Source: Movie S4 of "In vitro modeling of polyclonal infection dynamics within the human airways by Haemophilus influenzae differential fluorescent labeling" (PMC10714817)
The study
The authors build plasmids for labelling strains of the respiratory bacterium H. influenzae with different fluorescent proteins, and use them to study mixed biofilms and mixed infection of cultured human airway cells.

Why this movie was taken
It is one of four live-infection movies (each strain alone, then mixed 1:1 and 5:1); this is the 5:1 R2866:86-028NP mix. Living human alveolar epithelial A549 cells are loaded with LysoTracker Deep Red (white), which marks acidic subcellular compartments. Strain R2866 expresses mCherry (red); strain 86-028NP expresses GFP (green). Confocal single-plane (2D) images, 20x objective, one every 30 s; imaging began 10 min after bacteria were added (called 0 min) and ran for roughly an hour. No clock is visible in the frames supplied. Left: whole field, scale bar 20 µm. Right: apparently the red-boxed area enlarged, with an unlabelled scale bar.

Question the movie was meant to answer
When both strains are present together, does each come to overlap with the cells' acidic compartments, when, and how do the two strains compare?

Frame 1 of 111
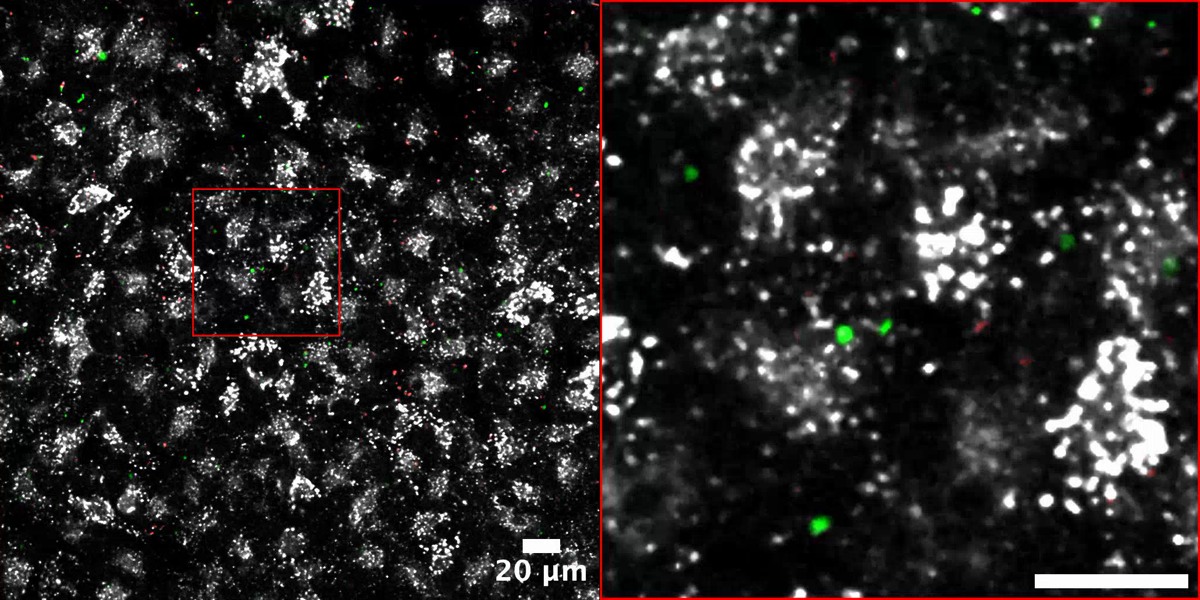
The A549 cells form a near-continuous layer, each recognisable by its own cluster of LysoTracker-filled puncta: late endosomes, lysosomes and probably some lamellar bodies, which are also acidic in this type II-like alveolar line. Proton pumps acidify these organelles, and the weakly basic dye is trapped inside. Loading varies, with some cells holding crowded, intensely labelled compartments and others only a faint haze, reflecting differences in acidic content or in how the optical plane cuts each cell.

In other studies, nontypeable *H. influenzae* adheres to airway epithelium, and a fraction is taken up, for example by macropinocytosis, and trafficked into endolysosomes. This experiment asks whether R2866 (mCherry) and 86-028NP (GFP) each reach acidic compartments when they compete for the same cells.

Ten minutes after inoculation, both strains have reached the layer as scattered single bacteria or small clumps. Most lie in dark gaps or beside puncta, suggesting early contact rather than established acidic residence. A few R2866 cells abut a heavily loaded cell's compartments, and one dim 86-028NP signal overlies faint puncta, but a single plane cannot separate attachment from uptake. R2866 does not look five-fold commoner here, perhaps because its mCherry is dim. Acid also quenches GFP more than mCherry, which could hide internalised 86-028NP.

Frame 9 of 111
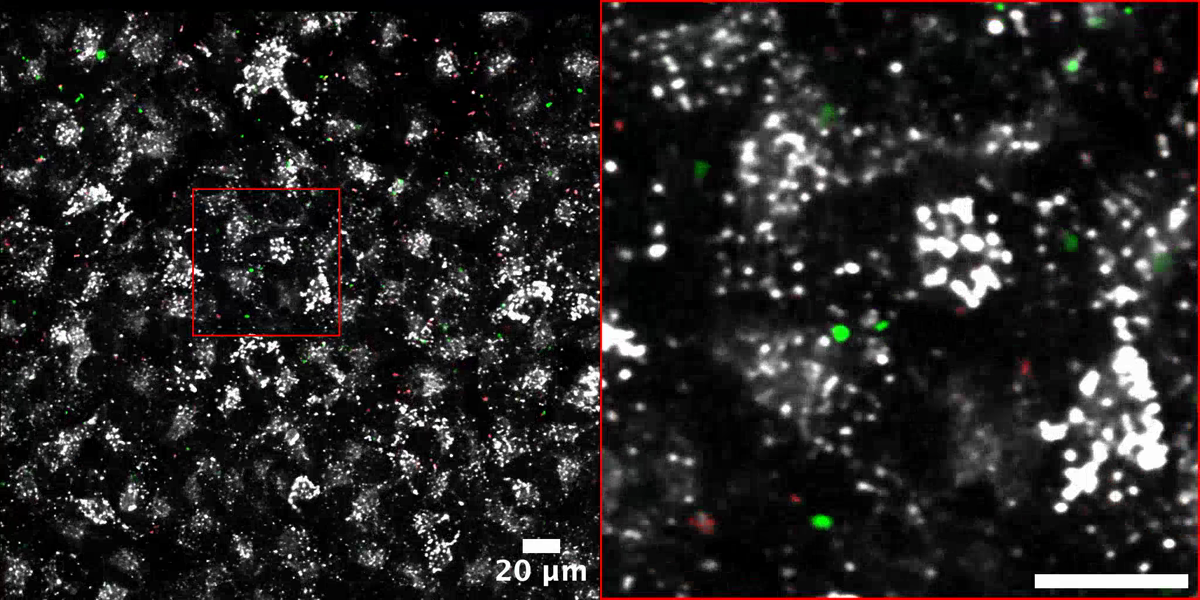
Over these four minutes the A549 cells keep shuffling their acidic organelles while the bacteria settle onto the layer. LysoTracker-positive compartments change place and outline between frames, yet each cell keeps its cluster, as expected for short microtubule-based runs, jostling and passage through the optical plane. The cells look active, with no obvious organelle response to infection.

Several 86-028NP bacteria hold almost the same positions throughout, and two more GFP signals appear and stay, so this strain is probably firmly attached. One newcomer touches a LysoTracker punctum and looks pale there, a candidate overlap. The dim 86-028NP signal noted earlier over faint puncta stays put while they rearrange, which weakens the case that it rides inside one of them.

Most R2866 signals come and go within a frame or two, suggesting loose contact or drift through the plane; one beside a heavily loaded cell lasts through the final frames. Neither strain yet shows clear, sustained residence in acidic compartments.

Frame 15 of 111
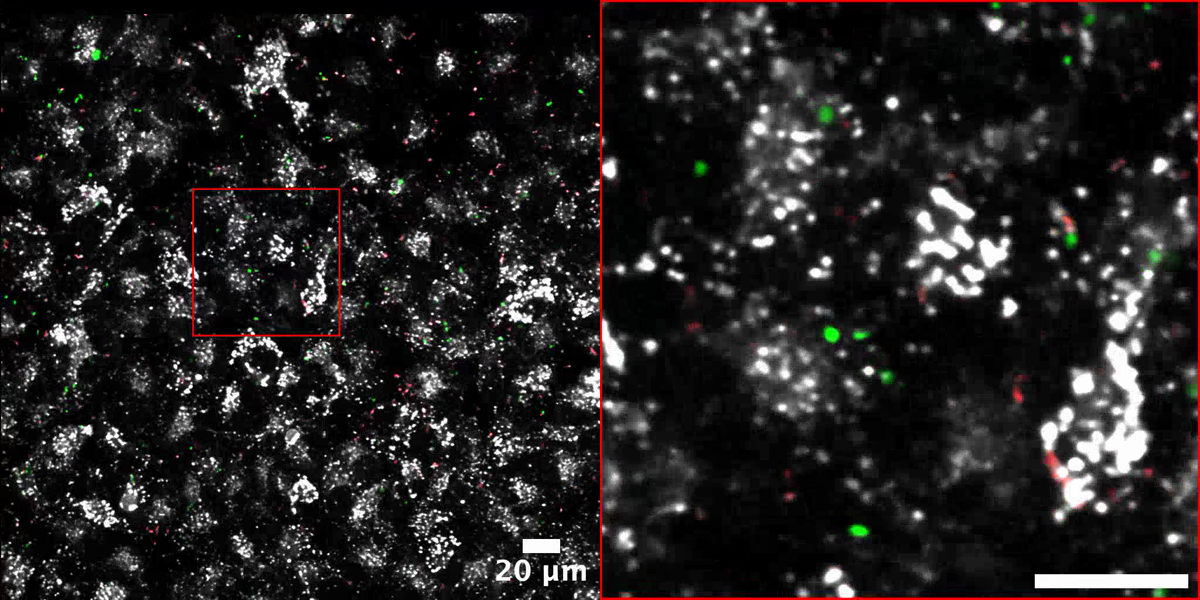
R2866 now begins to hold on to the A549 cells. An mCherry signal appears faintly at the edge of the heavily loaded cell's acidic cluster, brightens within 30 s, and stays against it for about two minutes. At several micrometres it is too long for one typical coccobacillus, so it is probably a short chain, a row of bacteria or a filament. A LysoTracker punctum partly overlies it, but most of it remains unlabelled, which fits surface adhesion beside lysosomes better than residence inside one.

Another R2866 signal joins a stationary 86-028NP bacterium and remains beside it for the last two frames, so the strains can share an attachment site. R2866 elsewhere still wobbles or flickers, as if loosely tethered.

86-028NP stays largely anchored and gains another lasting signal. The earlier pale candidate overlap has faded, suggesting passing contact, while a different 86-028NP signal persists within another cell's LysoTracker haze.

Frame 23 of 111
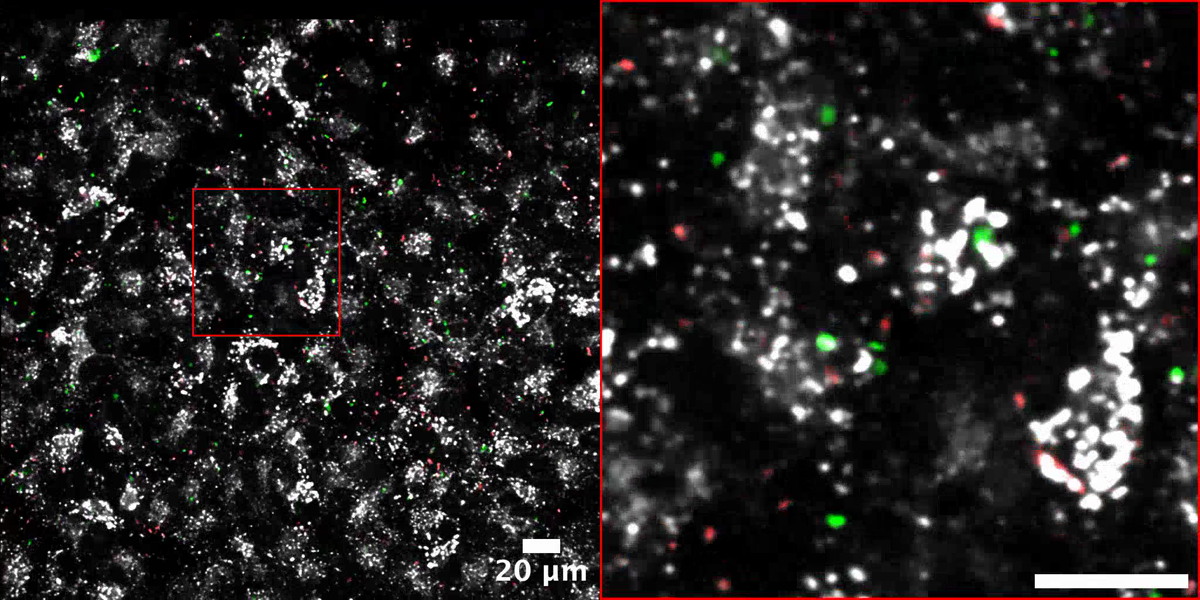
86-028NP makes its most persistent contact yet with an acidic cluster. A bacterium appears among a compact cell's crowded LysoTracker compartments within 30 s and stays for the remaining 3.5 min while the organelles shift around it. So sudden an arrival better fits landing above the cluster, or entry into the optical plane, than uptake followed by phagosome maturation. Its bright GFP and the largely unlabelled space it occupies also argue against a strongly acidic lumen, though bacterial pH buffering could preserve GFP. Another 86-028NP bacterium overlaps a punctum for about a minute, then separates, probably as the mobile organelle passes beneath it.

R2866's elongated signal remains along the heavily loaded cell's edge, now for about six minutes, as puncta slide over and beside it, which strengthens the case for stable adhesion. More R2866 signals dot the layer, suggesting continued settling, while the one paired with 86-028NP fades by the last frame, so that association was probably loose. Both strains now sit against acidic organelles, but neither clearly travels with one.

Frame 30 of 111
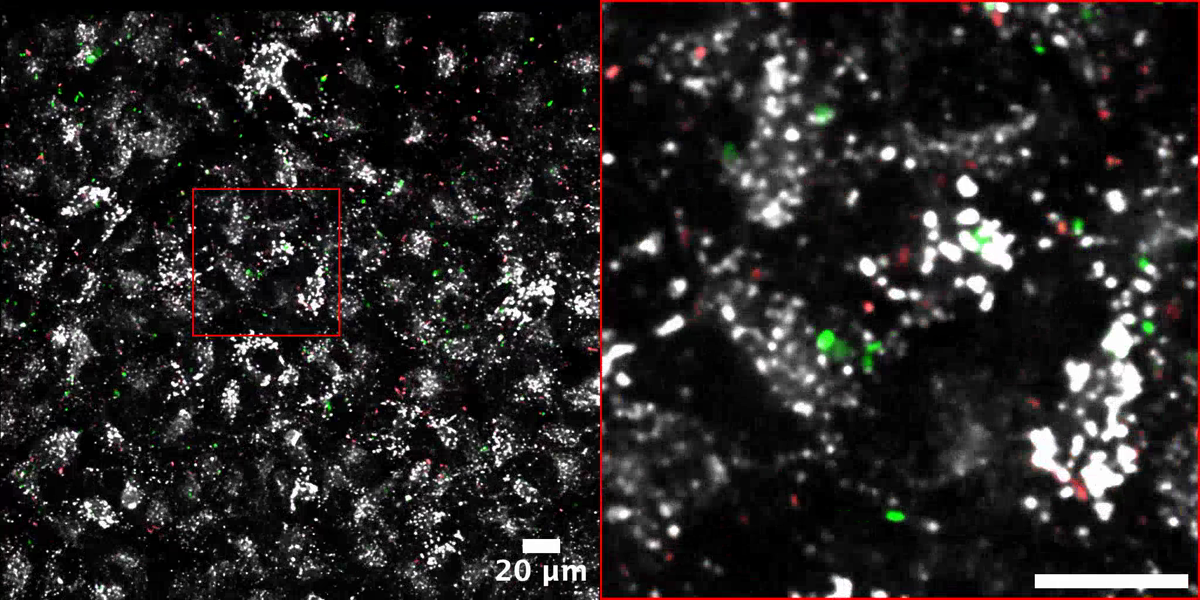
Both strains keep their footholds among the A549 cells' acidic organelles, but proximity has not clearly become residence. In the compact cell, 86-028NP stays put for another 3.5 min while LysoTracker compartments rearrange; by the last frame they cover more of it. That is its closest overlap so far, but a single frame could simply catch organelles passing above or below. Its persistent GFP still argues against strong acidification.

R2866's elongated signal, now present about 9.5 min, pivots while puncta gather on both sides. It is therefore less peripheral than the earlier edge-adhesion reading implied: it may be inside the cell, or adhering to a flexible membrane above the organelles. Its mCherry would survive acid, so brightness cannot decide.

Elsewhere, one 86-028NP bacterium creeps roughly 7 µm, perhaps by type IV pilus twitching or passive drift, while more GFP signal joins anchored neighbours. An R2866 bacterium alternately overlaps and separates from an 86-028NP bacterium, suggesting loose contact rather than exclusion between strains.

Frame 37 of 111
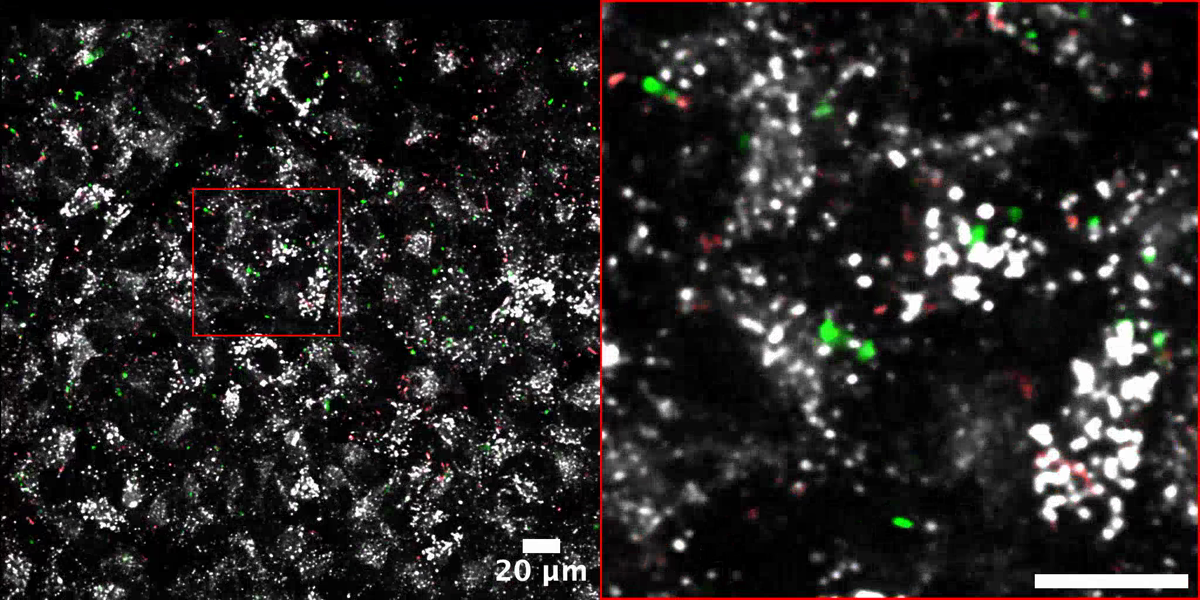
The A549 cells keep moving acidic organelles around both strains without capturing either for long. In the compact cell, the LysoTracker compartments that had closed over 86-028NP part again, leaving its GFP exposed at the cluster's upper edge. The closest overlap noted at frame 30 was therefore transient, most likely organelles crossing above or below the bacterium.

R2866's elongated signal, now present about 13 min, stretches to roughly 8 µm, then ends arched among the heavily loaded cell's puncta. That flexing fits a chain or filament better than a single rod. Its shape shifts with the surrounding organelles, which favours close mechanical coupling to this cell, but it stays largely unlabelled, so a nonacidic or surface position remains possible.

86-028NP also gains a lasting contact at this cell's opposite end. Elsewhere, a newly arrived 86-028NP bacterium moves several micrometres, then settles with R2866 beside it for the last three frames, perhaps as a mixed clump. The earlier loose pair separates again.

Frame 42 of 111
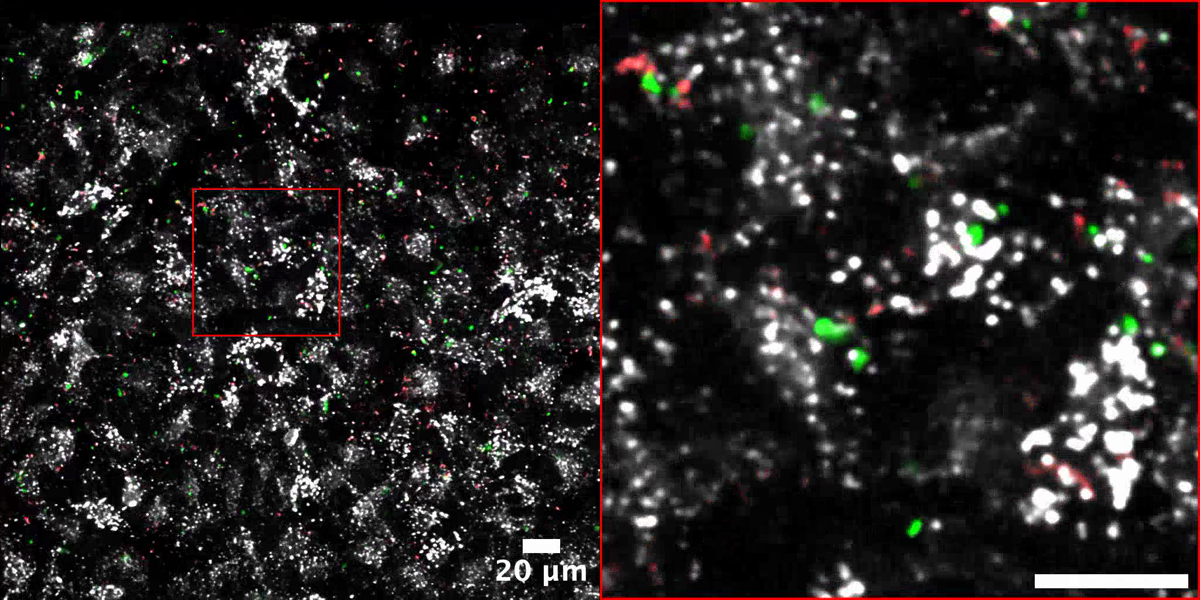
Contacts are consolidating more than bacteria are being captured. In the heavily loaded cell, R2866's elongated signal has now lasted about 15.5 min and keeps its arch while LysoTracker puncta cross and separate from it. A length still shows through, so nothing suggests that one acidic compartment encloses it, and its depth remains unresolved.

At this cell's opposite end, one 86-028NP bacterium brightens beside the cluster, probably settling into the optical plane. Its neighbour acquires a LysoTracker-positive centre that recurs over the last four frames (about 1.5 min), making it a better overlap candidate than earlier brief crossings. Its GFP persists around the centre, so a small organelle lying above or below is as plausible as uptake. In the compact cell, organelles tightly flank 86-028NP but leave it exposed.

Elsewhere, R2866 signal grows beside an anchored 86-028NP bacterium and persists, suggesting recruitment into a mixed clump; 2.5 min is too short for growth alone to explain it.

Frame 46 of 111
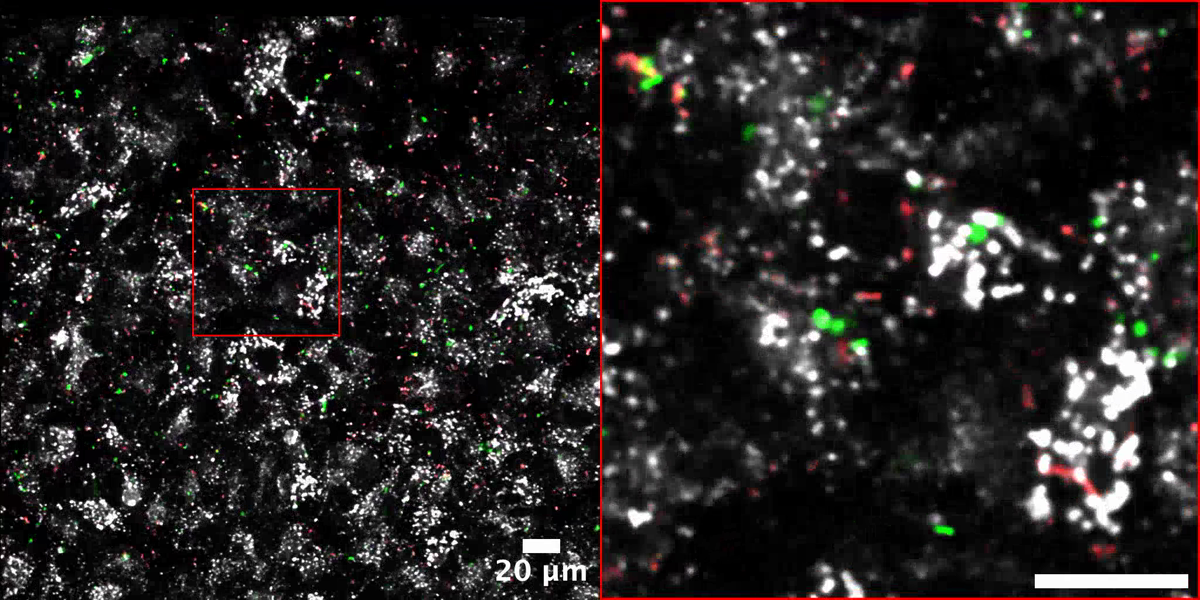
The acidic organelles stay mobile around bacteria that hold their places, and the strongest 86-028NP overlap candidate loosens. At the heavily loaded cell's far end, the LysoTracker punctum stays central to the GFP signal for another minute, then sits at its edge as the GFP stretches and shifts. They still touch after about 3.5 min, so the association is persistent, but the offset favours a neighbouring organelle over an acidic lumen enclosing the bacterium.

R2866's elongated signal, now about 17.5 min old, brightens and partly straightens, probably settling more fully into the optical plane. Puncta sit at points along it while the rest stays unlabelled, as before.

In the mixed clump, mCherry and GFP now overlap rather than merely abut, consistent with the strains packing more closely or stacking. In a gap, one 86-028NP rod turns and creeps roughly 4 µm in one direction while neighbours stay put; pilus twitching is possible, but so is passive dragging.

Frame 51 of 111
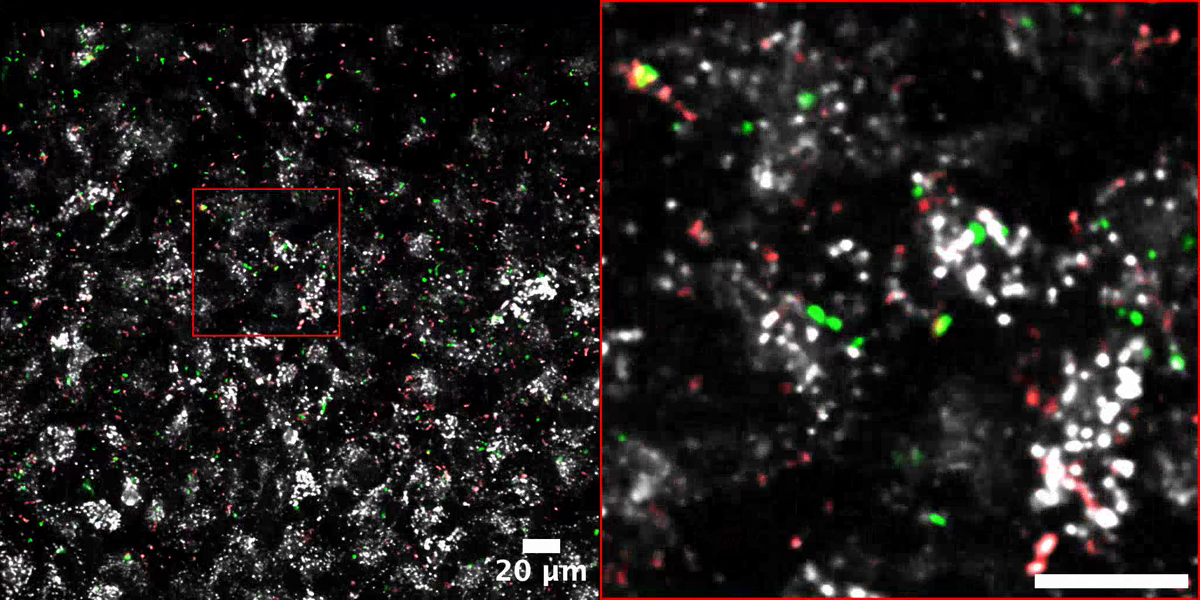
A bright R2866 body sweeps past the compact cell, and its pale core is weak evidence for an acidic compartment. The body appears below that cell, travels about 6 and then 8 µm in successive intervals, and leaves the plane. Its core looks LysoTracker-positive, but the paleness fills the rod's own outline. Brighter R2866 is generally paler here, even in dark gaps, and R2866 infecting alone shows the same cores; so mCherry light reaching the far-red channel, or dye bound to the bacterium, is likelier than a lysosome around it. The net speed (roughly 0.2–0.3 µm/s) would suit motor-driven transport, but abrupt arrival and loss in a dark region fit a drifting bacterium better. By the last frame, another pale-cored R2866 signal lies just outside the heavily loaded cell's cluster.

The elongated R2866, now about 20 min old, remains only punctually overlapped. The 86-028NP candidate at this cell's opposite end looks pale briefly, then lacks a clear LysoTracker centre, weakening the case for enclosure; in the compact cell, GFP also remains exposed. Elsewhere, 86-028NP arrives with R2866 and stays about 1.5 min, their signals increasingly overlapping in what is probably another mixed contact.

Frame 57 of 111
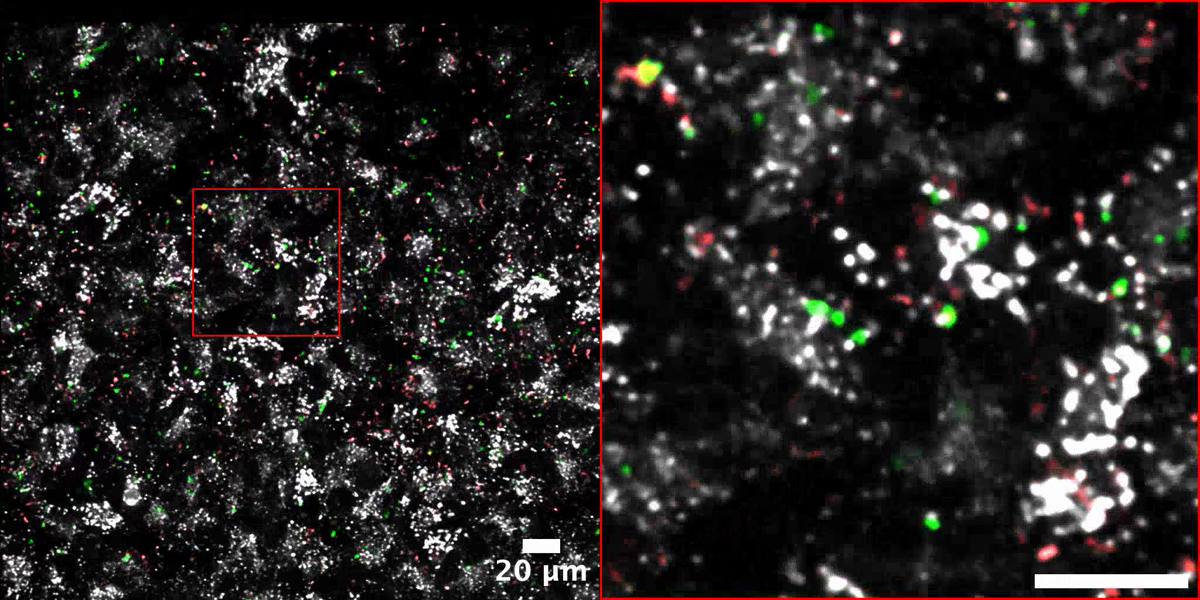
The heavily loaded A549 cell now packs its acidic organelles more tightly around R2866's elongated signal. Over the last minute and a half, LysoTracker puncta crowd into larger masses over and beside it, and by the end only short stretches of mCherry, now about 23 min old, show between them. This is its greatest overlap so far. Organelles may be gathering on an internalised bacterium, but similar clumping in the compact cell suggests general reorganisation or a small focus change, and no single compartment encloses it.

Other bright, pale-cored R2866 bodies flash through dark areas for a frame or two, as expected for drifting bacteria whose paleness comes from their own brightness or bound dye. Near the upper edge of the layer, R2866 instead holds on: a short row of mCherry spots stays along a faintly loaded cell for the whole interval, with few LysoTracker puncta on it.

Below the compact cell, the mixed R2866/86-028NP contact persists, and a LysoTracker punctum touches it in the last two frames. Within that cell, 86-028NP remains exposed. Another 86-028NP bacterium turns and shifts roughly 4 µm beyond the heavily loaded cluster, so it is not firmly anchored.

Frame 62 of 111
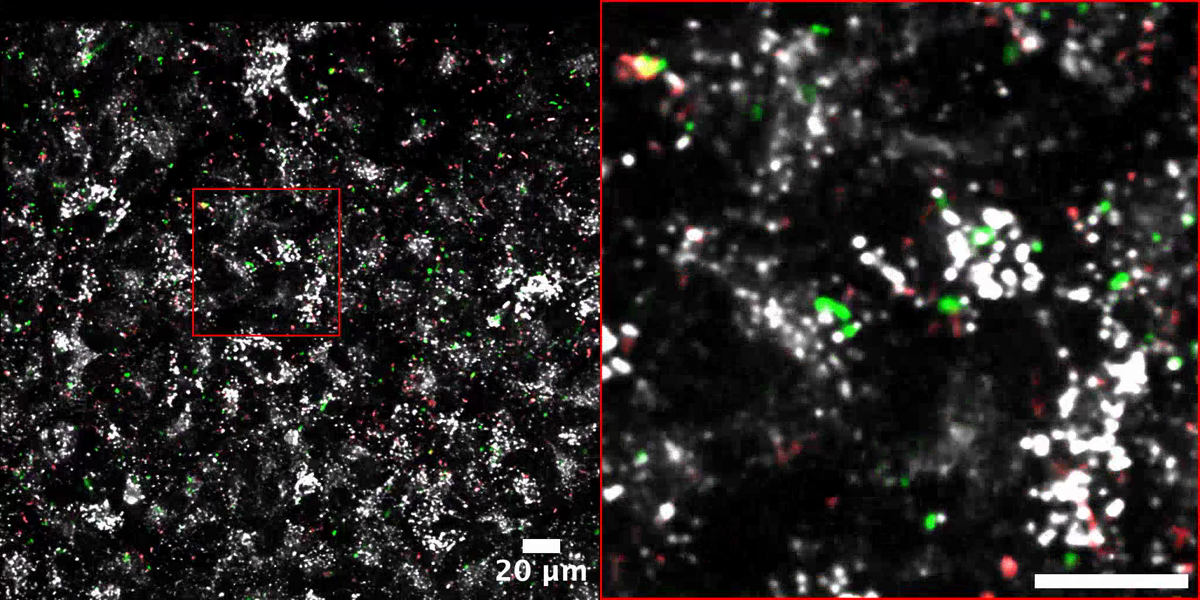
The A549 cells' dense organelle packing loosens again, exposing the bacteria it had partly hidden. In the heavily loaded cell, R2866's elongated signal, now about 25.5 min old, re-emerges as a narrow unlabelled streak between LysoTracker masses, which then break into smaller puncta. The greater overlap at frame 57 was therefore transient, and progressive enclosure looks less likely. The compact cell's cluster also resolves into separate puncta, fitting general organelle movement or a small focus change. Its 86-028NP bacterium ends curved around a LysoTracker centre, a new but single-frame candidate.

Below that cell, the mixed contact comes apart: a punctum briefly overlies it, then R2866's mCherry dwindles and shifts aside while 86-028NP stays. Another mixed clump, farther away, still holds together.

In the gap between cells, a LysoTracker punctum stays beside one 86-028NP bacterium throughout, changing sides. That suggests close tethering, perhaps to a thin cell edge, but not an acidic compartment around the bacterium.

